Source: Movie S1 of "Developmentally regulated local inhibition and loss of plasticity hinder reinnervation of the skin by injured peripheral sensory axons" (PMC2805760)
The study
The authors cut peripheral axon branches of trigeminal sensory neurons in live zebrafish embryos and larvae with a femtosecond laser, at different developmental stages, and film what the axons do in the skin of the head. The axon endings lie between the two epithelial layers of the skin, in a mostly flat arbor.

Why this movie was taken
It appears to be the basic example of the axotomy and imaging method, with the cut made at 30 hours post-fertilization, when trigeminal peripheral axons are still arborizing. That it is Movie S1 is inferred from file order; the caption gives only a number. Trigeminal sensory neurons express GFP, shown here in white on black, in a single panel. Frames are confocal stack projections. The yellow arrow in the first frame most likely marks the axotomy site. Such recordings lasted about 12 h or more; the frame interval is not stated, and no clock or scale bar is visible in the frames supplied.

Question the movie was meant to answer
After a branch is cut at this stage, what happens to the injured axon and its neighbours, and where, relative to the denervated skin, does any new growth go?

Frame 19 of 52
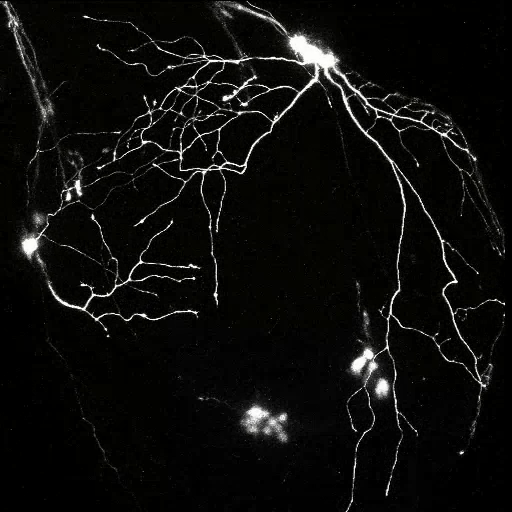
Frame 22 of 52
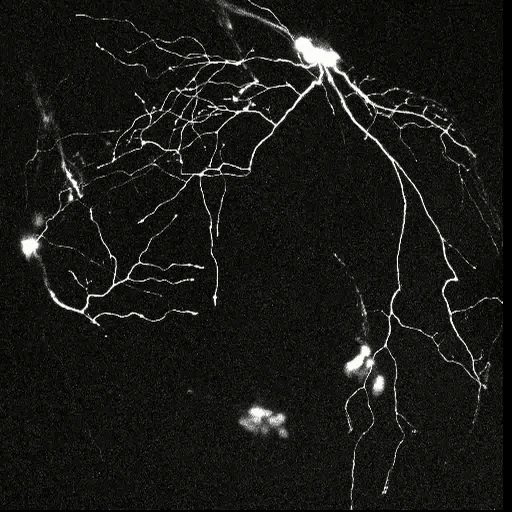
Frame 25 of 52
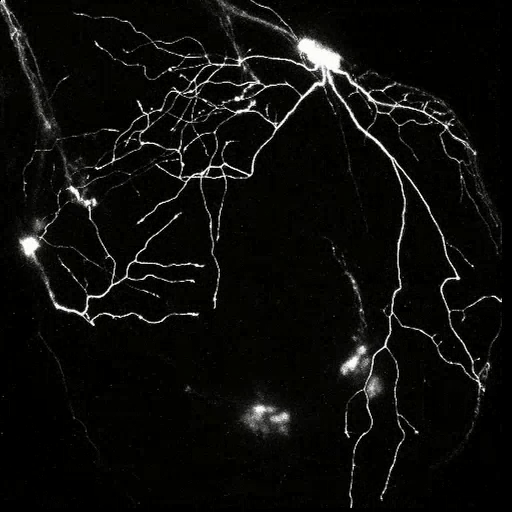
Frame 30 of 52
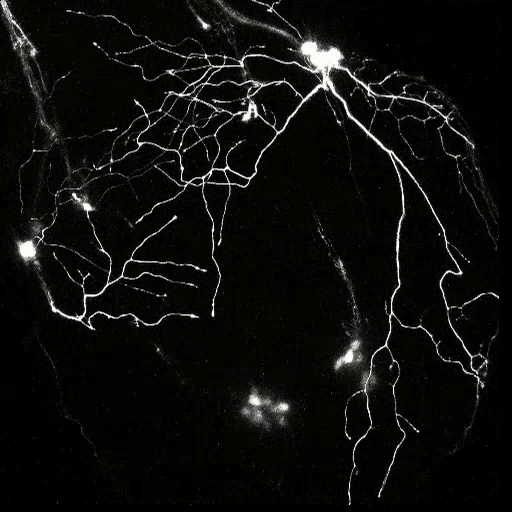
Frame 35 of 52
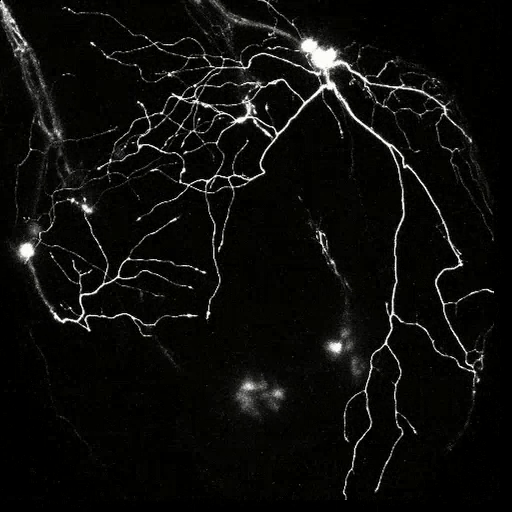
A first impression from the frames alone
An uncut skin axon seems to close a loop on itself and keeps it. A side twig appears on this branch by about frames 8-11, grows sideways, turns to run alongside its parent, and by about frames 24-28 its end converges with the parent further out. The oval outline then persists to frame 52 with no visible retraction, and only one process seems to continue beyond it. Repulsion between sensory branches is established in earlier work and would predict turning away or withdrawal. A lasting self-contact next to a standoff elsewhere in the same embryo would mean that contact does not always repel. Crossing at different depths, or the twig belonging to a second neuron in the same bundle, could look the same.

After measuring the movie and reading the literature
A skin nerve twig hooks but stays apart
A side twig of an uncut fish skin nerve curves back towards its own parent branch, seems to touch it clearly in just one frame, and then a visible gap remains in all 26 later frames, so the apparent closed loop is an open hook.

The reader saw a side twig on an uncut sensory branch curve round, rejoin its parent and stay joined, and took this as a self-contact that escapes repulsion. The growth history is right. The lasting join is not there.

The twig is present by frame 8, extends sideways until about frame 13, then turns and grows alongside its parent. In frame 26 a thin process reaches the parent, within the resolution of the image. In frame 27 the tip is about 7 pixels back. A gap, median 5.7 pixels, is then present in 26 of 26 frames to the end (seen). Frame 26 was not among the stills the first reader was given.

A closed-hole test agrees: of 39 frames, only frame 26 passes at z of 5 or more (z = 9), at four smoothing widths. The test is not blind. It finds apparent closure in 29 of 29 frames in movie 04 and in the last three of movie 05. A synthetic one-pixel bridge is detected in 24 of 26 frames at grey 45, but in only 10 of 26 at grey 30. So a very dim bridge cannot be ruled out. Weak links do appear: frames 20 and 50 reach z 3, five frames reach z 3.5-4.5 under heavy blur, and the gap narrows slightly at the end.

The figure's times (20 to 720 min) over about 45 intervals suggest roughly 15 minutes per frame, and its scale bar roughly 1 micrometre per pixel. Both are my inference. The clear contact then lasted less than about half an hour, and the gap is several micrometres.

What is untested is cause. This is one event. Optical sections, single-cell labels and a larger sample would be needed to tell repulsion from a stalled tip or a crossing at another depth. Contact repulsion is the likeliest cause because wild-type zebrafish sensory axons most often retract after meeting another or their own branch (PMC9596160), and the source paper relies on axon repulsion.

The source paper does not mention the twig, and Figure 1 crops this region out. Figure 2F draws an apparently closed loop in a regenerating axon, without comment. That case, in movie 04, suits the reader's idea better, but it is one projected axon and could be a crossing.

Verdict: a persistent closed loop is not real here. What is seen is a hook, one brief apparent touch and a standoff, consistent with known self-avoidance. Low interest.

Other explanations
(1) Lasting visible self-contact (the reader's claim). For: looks closed on thumbnails. Against: gap in 26 of 26 frames; the test finds a closure in movie 04 in 29 of 29 frames. Probability 0.02.
(2) A hidden bridge dimmer than the detection limit (about grey 30-45 for a one-pixel line). For: weak links at frames 20 and 50 and under heavy blur; high display contrast. Against: frame 26 was detected; real frames reach z 3 in 1 of 26, whereas grey-20 bridges would give about 12 of 26. Not excluded below about grey 20. Probability 0.05.
(3) Twig simply stalls; the frame 26 touch is incidental or at another depth. For: growth slows elsewhere; narrow late gap. Against: approach, touch and step back in consecutive frames. Probability 0.28.
(4) Twig from a second neuron in the bundle. Cannot be excluded; it would make this contact between neurons, not closure.

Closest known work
Nearest opened: PMC9596160 (by keyword): wild-type zebrafish Rohon-Beard peripheral axons retract or turn away after self or non-self contact; klc4 mutants fasciculate, including self-fasciculation; wild-type fasciculation is rare, not absent. Same: brief contact then withdrawal. Differs: trunk, not head, neurons. Nothing is left as new here beyond one more example of the same kind.
PMC2805760 (source, opened): cites axon repulsion and suggests isoneuronal repulsion proteins.
PMC2959082 (review, opened by keyword): only returned the reference entry for Sagasti et al. 2005, 'Repulsive interactions shape the morphologies and functional arrangement of zebrafish peripheral sensory arbors', not found in PMC and not read.
PMC2726581 (opened by keyword): method, 20x 0.5 NA objective and projections.
PMC3121664 (opened by keyword): nothing on peripheral self-contact in the returned passages.

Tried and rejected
A check: fixed-threshold row-based segmentation broke the thin twig and gave false large gaps; not used. A check: threshold-sweep connectivity; agrees (link 3-9 grey levels in frames 28-51 against 29 in frame 26; 14 in frame 52, where background noise is highest), but frame 50 failed on the parent itself. A check: first synthetic-bridge test failed (tip found in only 3 of 25 frames); replaced by a check. Fine processes between the two upper branches also nearly bridge in frames 33, 36, 40-41 and 50-52; seen by eye only, not measured.

